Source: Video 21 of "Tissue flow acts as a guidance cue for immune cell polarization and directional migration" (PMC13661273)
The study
The authors study how embryonic myeloid (EM) cells, the first immune cells, disperse from the anterior ventral blood island in Xenopus laevis embryos, and how they relate to the surrounding ectoderm. They use cultured explants and whole living embryos.

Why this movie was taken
The text cites it for tracking in live, unwounded embryos, after the same analysis in explants; the file caption itself gives no details. No perturbation is mentioned. Left: fluorescence, apparently ectodermal nuclei in cyan and labelled EM cells in orange (colours inferred from the methods; the exact labels for this movie are not stated), with numbered coloured lines for tracked EM cells, which were followed by hand. Right: the same field with ectodermal nuclei segmented and tracked automatically; the colours appear only to separate objects, and lines are tracks. The large orange area at lower left is not named. The clock runs from 0 to 495 min over 100 frames, about 5 min apart. Scale bar 50 µm.

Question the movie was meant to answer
How do EM cells and nearby ectodermal cells move in the living embryo, and is there any relation between their directions or speeds?

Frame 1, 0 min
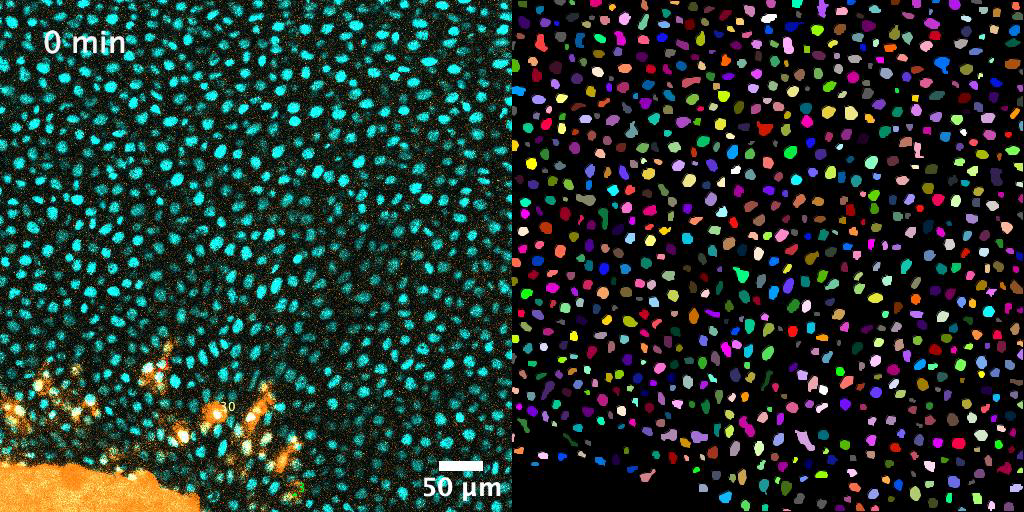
Embryonic myeloid (EM) cells, the embryo's first immune cells, are at an early stage of spreading in this field: all the clearly labelled ones lie within roughly 150 µm of a large labelled mass, and the ectoderm beyond is empty of them. The mass is probably their source, the anterior ventral blood island or labelled tissue placed there, though it is not identified.

In Xenopus, these cells are known from other work to leave the blood island and migrate through the embryo before the circulation can carry them. They probably crawl in the narrow space beneath the ectoderm, pulling on its underside or on matrix. Some are rounded, while others are elongated with extensions pointing away from the mass, as expected of motile cells, but one frame cannot give direction.

The ectoderm is a dense, continuous sheet with no wound to recruit them. Its nuclei differ in brightness, perhaps because they lie at different depths in a layered epithelium.

Tracking both populations asks whether EM cells move independently, travel with a shifting sheet, or move against it. Embryo growth or drift could also displace both together, so motion relative to neighbouring ectodermal nuclei will matter most. No displacement can be judged yet.

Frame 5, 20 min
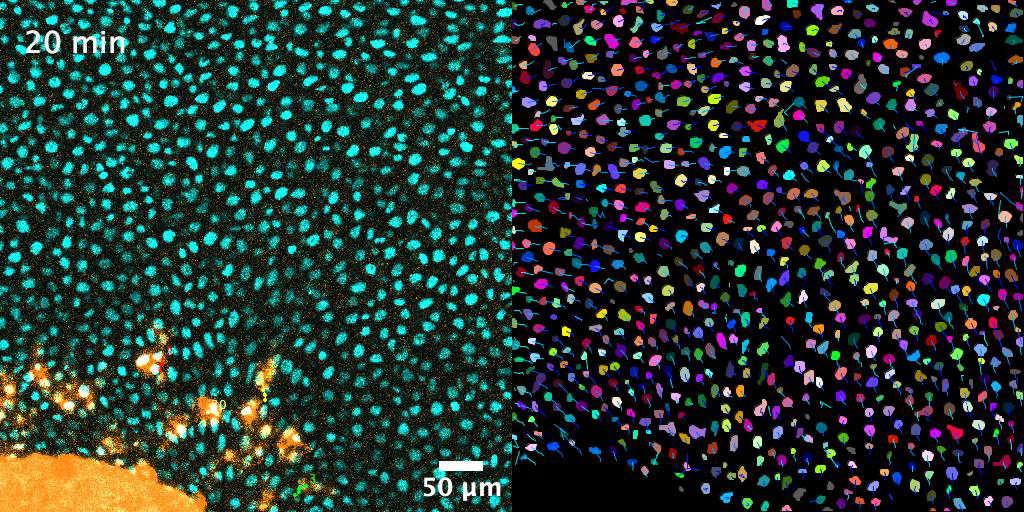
The EM cells have barely advanced over their surroundings, while the ectoderm above them is already shifting as a coherent sheet. Neighbouring nuclei travel together by roughly 8–15 µm in 20 min, and their direction changes smoothly from sideways on one flank of the field to away from the large mass on the other. Such order suggests stretching or flow of the tissue. Part may instead be growth or slow rotation of the embryo, especially as the mass's edge also creeps outward.

Several EM cells, including the rounded cell 30, move by a similar amount to nearby nuclei, so this is probably largely passive carriage. Cell 2 is an exception: the elongated body seen at the start has resolved into two parts, the front one moving about 15 µm outward and opening a gap behind it. These are probably two cells separating as the leader crawls. No EM cell has yet entered the distant ectoderm, and the interval is too short to establish a directional relationship.

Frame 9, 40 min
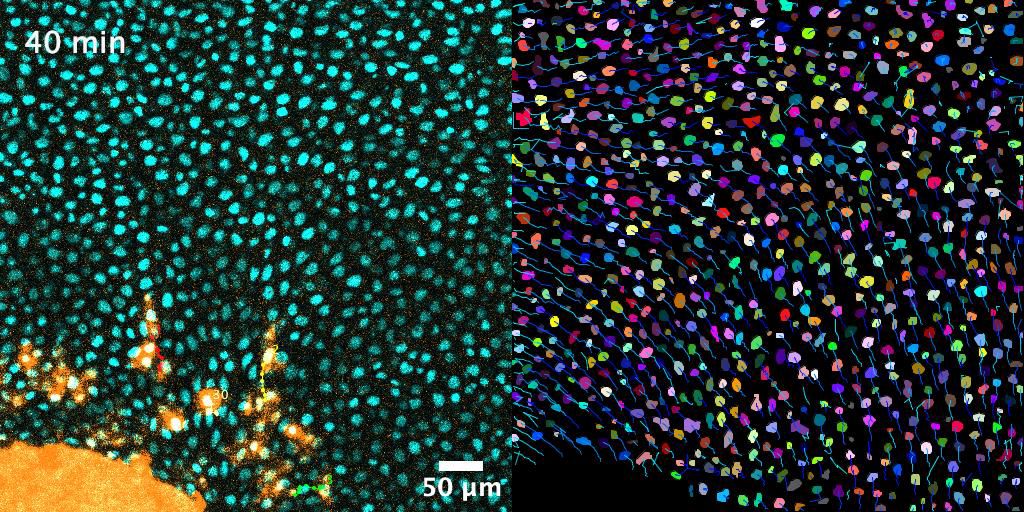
Some EM cells now move differently from the sheet they lie beside, which carriage cannot explain. The ectoderm keeps flowing in the same ordered pattern, with nuclei near the EM cells shifting another 10–12 µm or so. Cell 30 and the rounded cell beside the red track keep pace with those nuclei. The mass's margin advances by a similar amount, which strengthens the idea that growth or slow rotation of the embryo accounts for part of the motion.

Over the same 20 min, cell 2 moves about 18 µm outward, well beyond its neighbours. The slender cell on the red track pushes its tip about 30 µm outward, stretching away from the rounded cell. It is probably extending an actin-driven protrusion and gripping tissue or matrix. The green-tracked cell travels sideways along the flank, across the mainly outward ectodermal flow.

EM behaviour is therefore mixed, and too few cells have moved independently to show whether sheet direction guides them.

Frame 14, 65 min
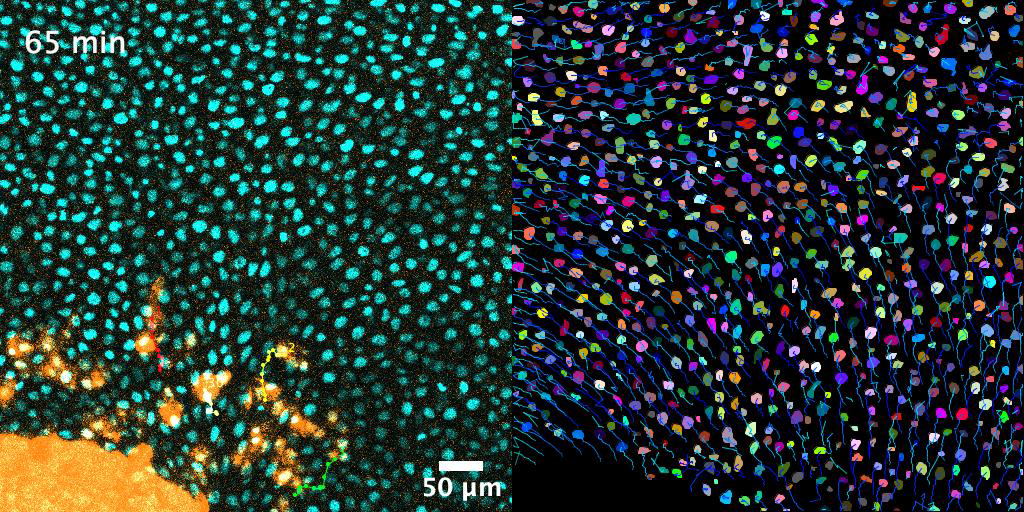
EM cells are now turning much more sharply than the ectoderm, so at least some of them are steering themselves. Cell 2 pointed outward until about 55 min, when it also spread an extension to one side. By 60 min the outward extension had gone and the body followed the side one, bending its path by nearly a right angle. This resembles two protrusions competing, probably through local actin assembly and adhesion, with the loser withdrawing.

The green-tracked cell turns the other way, from sideways to outward, covering about 45 µm in 25 min and now running close to the local ectodermal flow. The sheet there still drifts mainly outward, by roughly 9–13 µm, but its weaker sideways component swings from away from this flank to toward it. Cell 2 bends to the same side, so a shared bias is possible, yet it travels about twice as far as the nuclei and turns far more. Simple carriage is therefore unlikely, while guidance by the sheet stays open.

The slender red-tracked cell pushes its tip about 25 µm further. Cell 30, round until now, becomes lobed by 65 min, perhaps starting to protrude, though division or an overlapping neighbour could look similar.

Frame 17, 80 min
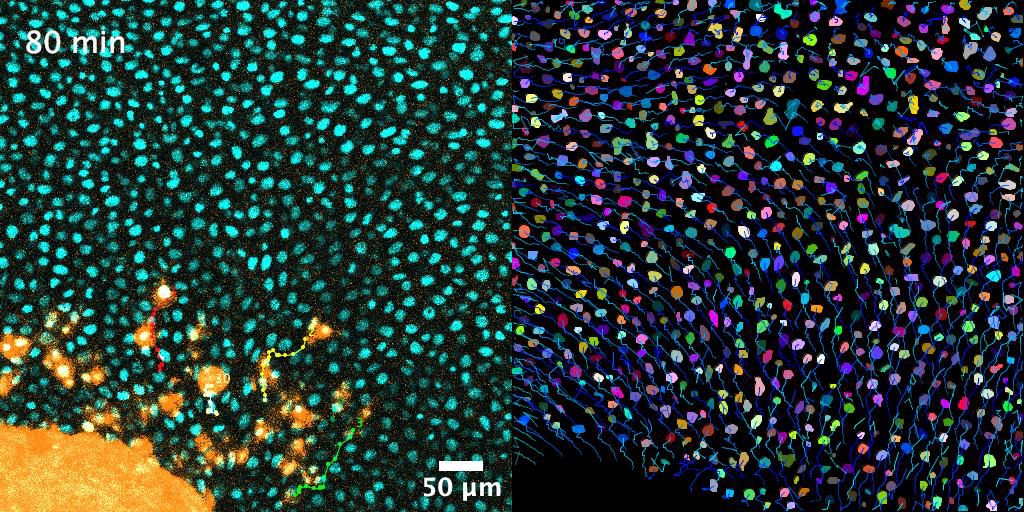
Cells 2 and 3 now clearly outrun the ectoderm. Each covers roughly 40–45 µm in 15 min, while nearby nuclei drift only about 10–13 µm, mostly outward. Cell 2 first continues sideways, then curves partly outward from about 75 min, so its earlier turn was a detour. Both cells now travel diagonally outward, loosely in line with the sheet but much faster. That fits guidance by the tissue, but simple dispersal from a crowded source would look similar.

The slender red-tracked cell completes what looks like a crawling cycle. Its tip stops advancing after about 70 min, and its stretched rear leaves the rounded neighbour and gathers forward, leaving a compact cell by 80 min. Rear release and actomyosin contraction probably drive this.

The rounded neighbour and cell 30 shift only about 8 µm, close to the sheet. Cell 30's lobe disappears within 5–10 min without a visible daughter, which makes division unlikely and suggests a failed protrusion or a brief overlap.

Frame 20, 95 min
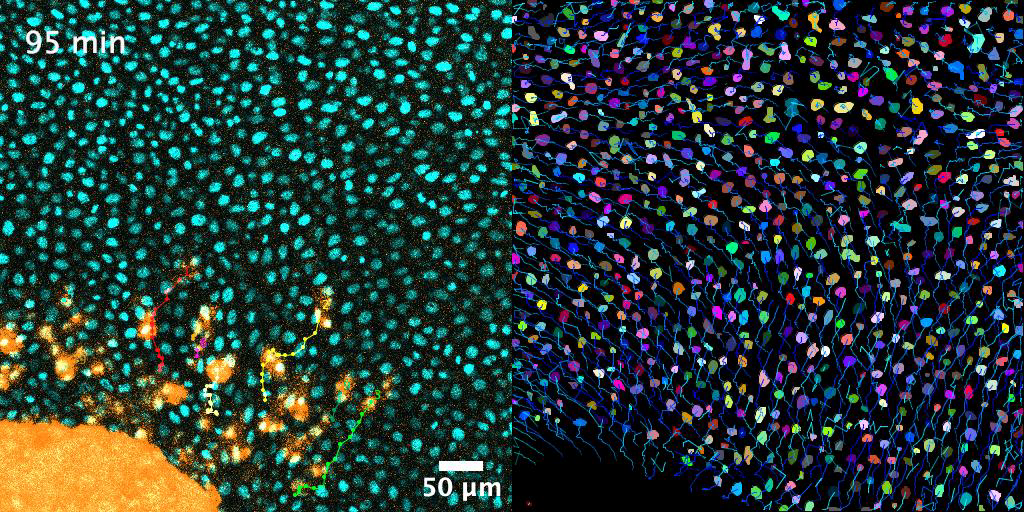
The red-tracked cell starts crawling again, supporting the cycle proposed earlier. It stays compact until 85 min, when a protrusion appears on one side. The body then follows it diagonally outward, ending about 40 µm from its 80-min position. Its bright centre gives way to a faint, ragged shape, perhaps because it flattens or moves out of the focal plane. This new heading seems to cut obliquely across the local ectodermal tracks, weakening the case for strict guidance by the sheet.

Cell 2, by contrast, turns from diagonal to nearly straight outward and elongates that way, coming closer to local flow as it covers about 25–30 µm. Cell 3 continues diagonally outward. Meanwhile cell 30 and the red cell's former neighbour shift only about 10 µm, similar to the sheet. Between them, a newly tracked (magenta) cell stretches outward with little net advance, perhaps polarizing before migration.

Outward dispersal is thus shared, but each mobile cell times its own pauses and turns, probably through local protrusion dynamics.

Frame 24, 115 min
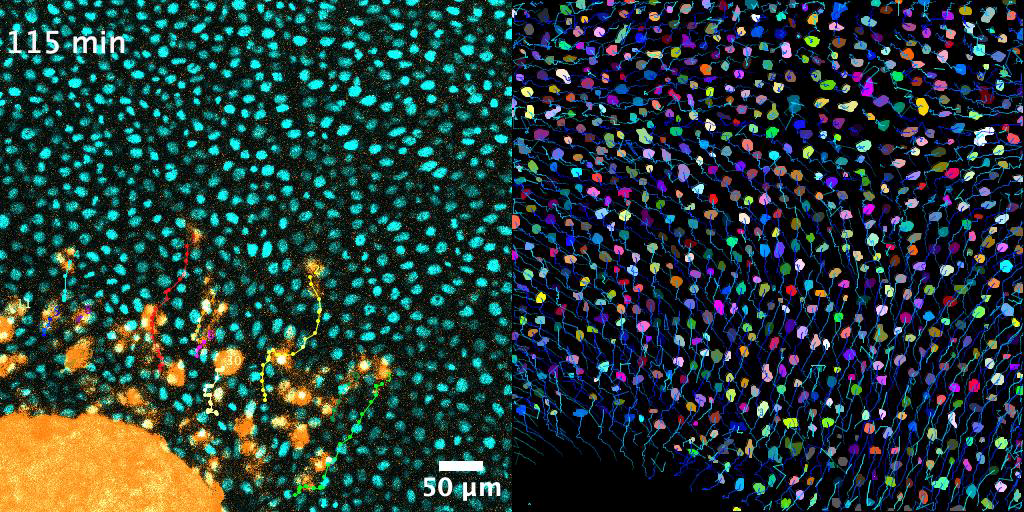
More EM cells are joining the dispersal, each leaving the crowded region at its own time. A cell at the front directly beyond the mass stays put until about 105 min, then crawls roughly 30 µm outward in 10 min. The red-tracked cell turns from diagonal to nearly straight outward. It stretches forward mainly between 100 and 105 min, pauses, then becomes compact by 115 min, repeating the extend-and-gather cycle. Cell 2 covers about 40 µm outward, veering slightly back toward its earlier side, while the green-tracked cell slows to about 20 µm.

The ectoderm keeps its ordered drift, about 7–11 µm and mainly outward around these cells, and the rounded cell 30 again moves only slightly, about 13 µm. The leading cells therefore converge on an outward heading at sheet-beating speeds, which could reflect guidance by the tissue or simply dispersal from a dense source.

Separate tracks now run beside the magenta one, so the stretching "cell" in my last note is probably at least two neighbours, the front one advancing.

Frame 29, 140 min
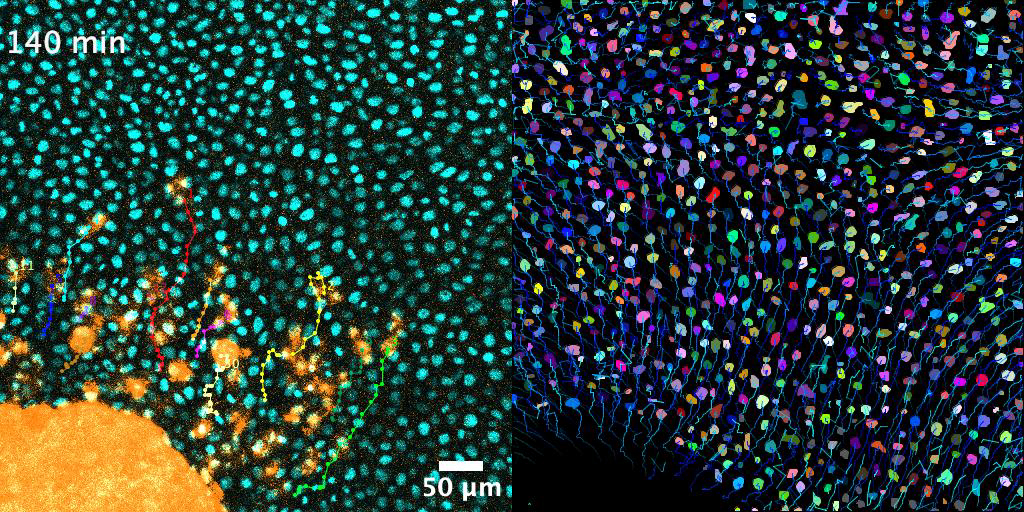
EM cells now steer against the sheet as well as along it. Cell 2, until now a leader, stops advancing and backs up about 20–25 µm obliquely toward the source, while the ectoderm beneath it still creeps about 5 µm outward and toward the flank. Passive carriage cannot produce that, and no labelled EM cell lies ahead to have repelled it, so it probably repolarized, building a new front on its former rear side.

The red-tracked cell holds still until about 120 min, then throws a protrusion outward and slightly to the opposite side, stretches along it by 130 min and gathers its rear by 140 min, a third extend-and-gather cycle covering about 60 µm. The leader directly beyond the mass turns obliquely the other way, so their headings converge, although the nearby ectoderm moves as one. My earlier impression that leaders were settling on a common outward heading therefore did not last.

Cell 11 and its blue-tracked neighbour move roughly 30–45 µm outward, and the magenta cell separates from its partner. Dispersal thus remains outward overall, but local sheet direction does not dictate each step.

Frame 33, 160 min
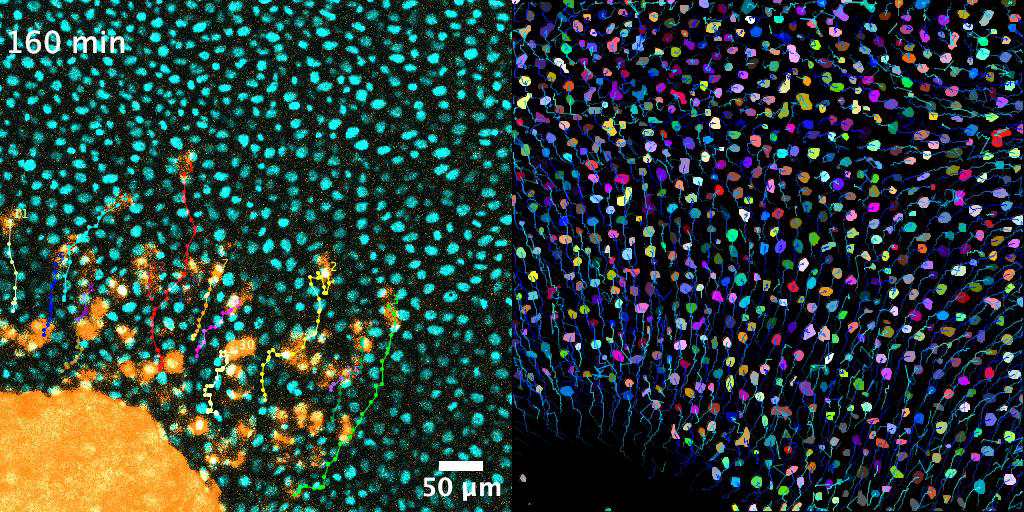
The leading EM cells keep gaining ground although the ectoderm beneath them has almost stopped moving outward. Close to the source, nuclei and the mass's margin still advance together by about 10 µm, but farther out the outward drift has nearly ceased, and on the far flank the sheet now moves mainly sideways. Over that stalled sheet the green-tracked cell gains about 45–50 µm outward and the red cell about 30 µm, swinging back to nearly straight outward. Cell 11 moves about 45–50 µm, mostly after 150 min, and the leader directly beyond the mass waits, then stretches obliquely from 155 min. Cell 2's retreat ends and it advances about 20 µm while nearby nuclei barely move, so its reversal was brief.

Cell 30, which until now has mostly ridden with the sheet, appears to start crawling. A small bump on its side becomes a broad lobe by 145 min. The cell stays stretched sideways until about 155 min, then gathers toward the lobe, ending some 15 µm away, partly across the outward ectodermal drift. This looks like a slow version of the red cell's extend-and-gather cycle, so roundness probably marks a waiting state rather than an immobile cell type, though an overlapping neighbour could contribute.

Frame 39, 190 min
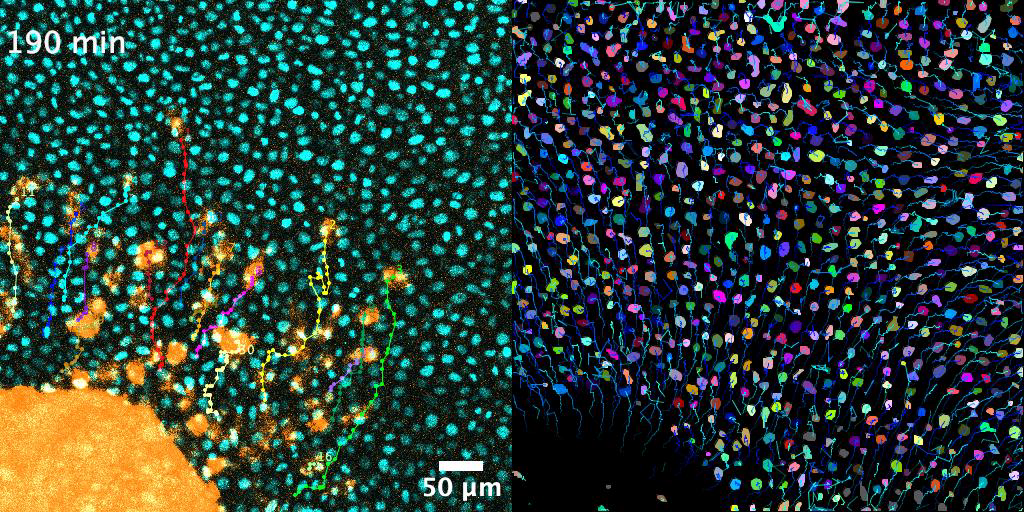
The ectoderm far from the source has begun to move back toward it, while the leading EM cells go on outward, so the two populations now part company in direction. Distal nuclei ahead of the crowd shift about 5–9 µm rearward in 30 min, far-flank nuclei move about 7–9 µm sideways, and near the source both the nuclei and the mass's margin advance only about 3–4 µm. The motion stays smooth from neighbour to neighbour, so this could be tissue flow or slow rotation of the embryo.

Cell 2, which had retreated and then idled, resumes crawling and gains about 50 µm outward, mostly after 170 min, although the sheet beneath it moves only sideways. The red leader waits until 170 min, jumps roughly 25–30 µm by 175 min against the rearward-moving nuclei, then pauses again. The leader directly beyond the mass draws in its oblique extension by about 175 min and turns straight outward. Cell 11 advances outward, then spreads sideways into an arc by 190 min, perhaps testing a new front, with labelled cells now strung out behind it.

Rounded cells near the source, such as cell 39, stay put. Cell 30 stalls, then stretches toward the opposite side at 190 min, although a neighbour may overlap it. The outward bias therefore does not need the sheet to move outward.

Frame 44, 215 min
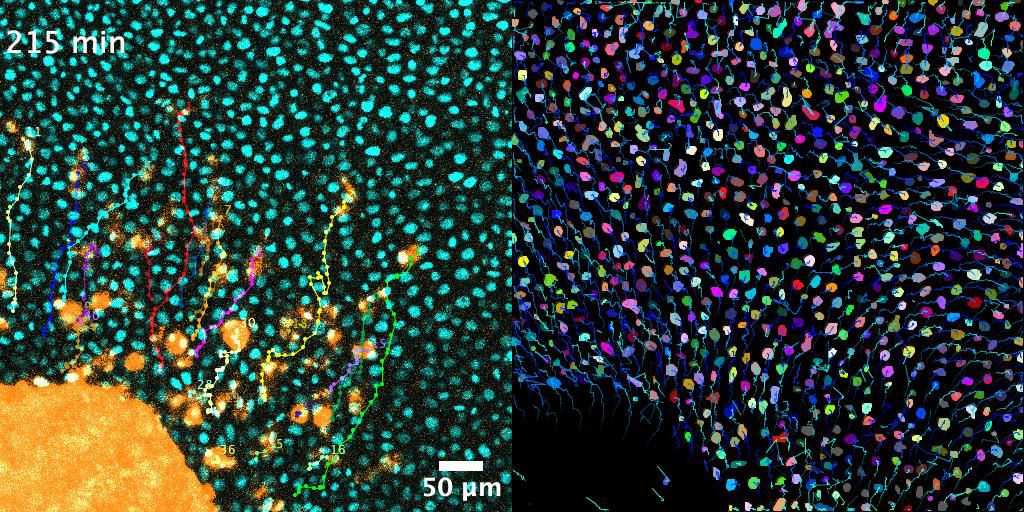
EM cells near the source now show both sides of the switch between waiting and moving. Cell 30's stretched shape at 190 min does not last: it rounds up by about 205 min and stays round, advancing only at about sheet speed. The large rounded cell on the dark-red track does the opposite, changing from bright and lobed to faint and ragged after 205 min. It is probably flattening and spreading protrusions, although movement out of focus or separation of overlapping cells could look similar.

The front continues outward in bursts. Cell 11's arc resolves into a straight advance of about 50 µm, so its sideways spread did not become a turn. Cell 2 pauses until 195 min, then gains about 50 µm, veering toward the flank. The green-tracked cell also veers flankward by about 25–30 µm, while the red leader advances only about 15 µm.

The ectoderm keeps its split pattern: nuclei near the source still creep about 4–6 µm outward, those under cell 2 move about 6 µm flankward, and those farther out slip about 4–6 µm back toward the source. Cell 2's flankward veer matches the local sheet in side, but its main, outward motion does not, and tissue drift cannot explain the leaders' speed.

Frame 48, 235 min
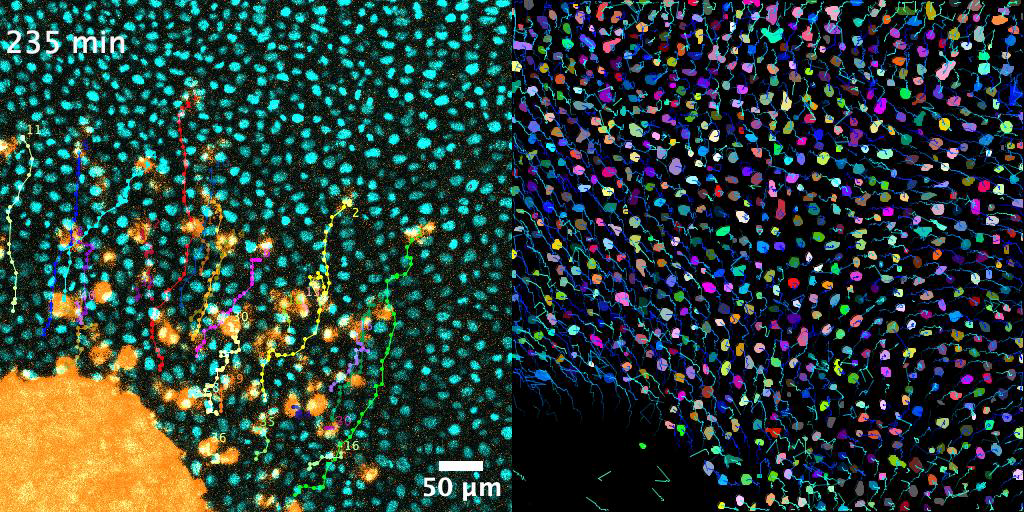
The leading EM cells mostly pause in this interval, which makes clear that the front spreads in bursts rather than at a steady pace. Cell 2 stops after its long run: its extended front withdraws after 225 min, leaving a compact cell roughly 10–15 µm back. The red leader and cell 11 shift only about 10–20 µm, and the cell that led directly beyond the mass gathers from a faint, ragged shape into a compact body with little advance. These cells have probably lost a productive front and have yet to build a new one.

The green-tracked cell still gains about 30 µm outward, mostly in the last 5 min, then stretches obliquely, while the blue-tracked cell gathers its rear and pushes on by about 25–35 µm. The magenta cell turns sideways toward the flank after 220 min, against the sheet beneath it, which now moves the other way. Rounded cell 30 barely moves.

The ectoderm is turning too. Near the source its sideways drift, away from the flank, roughly doubles to about 8–10 µm, while the far flank and distal sheet creep slightly rearward. Some leaders pause as this swing begins, but nuclei around them shift only a few micrometres and the green-tracked cell does not stop, so a causal link is doubtful.

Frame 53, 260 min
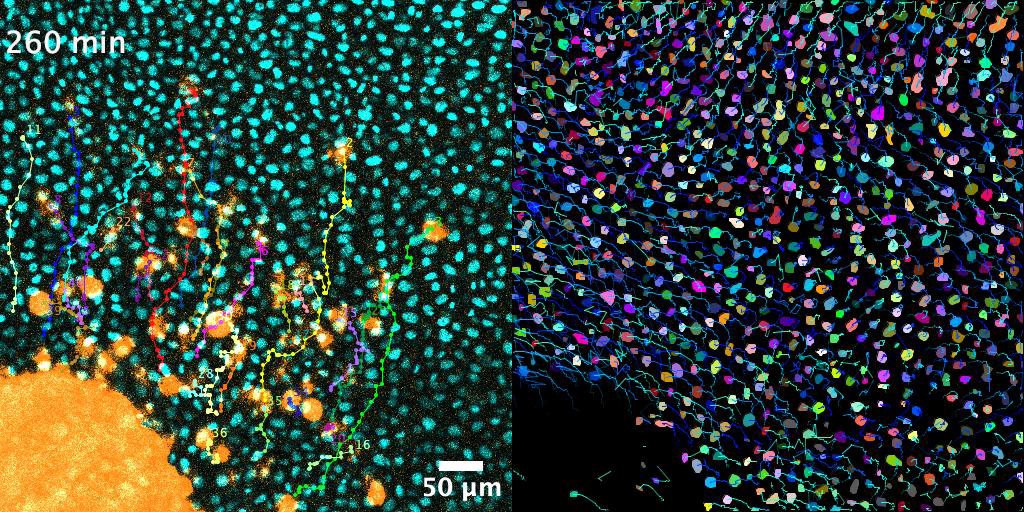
The front advances one cell at a time again, with cell 2 crawling straight against the ectoderm beneath it. Compact at 235 min, cell 2 extends a long outward front by 245 min, stays stretched, then gathers its rear by 260 min, gaining roughly 55–60 µm while nearby nuclei move about 8 µm back toward the source. Its pause was therefore probably time spent building a new front. The blue-tracked cell gains about 35 µm outward, and cell 22 changes from compact to slender and outward-pointing after 250 min. The green-tracked cell does the reverse, drawing its oblique extension into a rounded body, and the red leader gains only about 15 µm. Cell 11 is no longer visible, probably having crossed the field's edge.

Near the source, the sheet, the rounded cells and the mass's flank margin all slip sideways away from the flank, nuclei by about 11–15 µm and the margin by about 15 µm, as expected of shared tissue or embryo drift. The purple-tracked cell travels some 45 µm obliquely, partly in this direction, so drift may bias its heading but is too small to account for its full displacement. Cell 30 looks larger, through spreading or overlap with a neighbour.

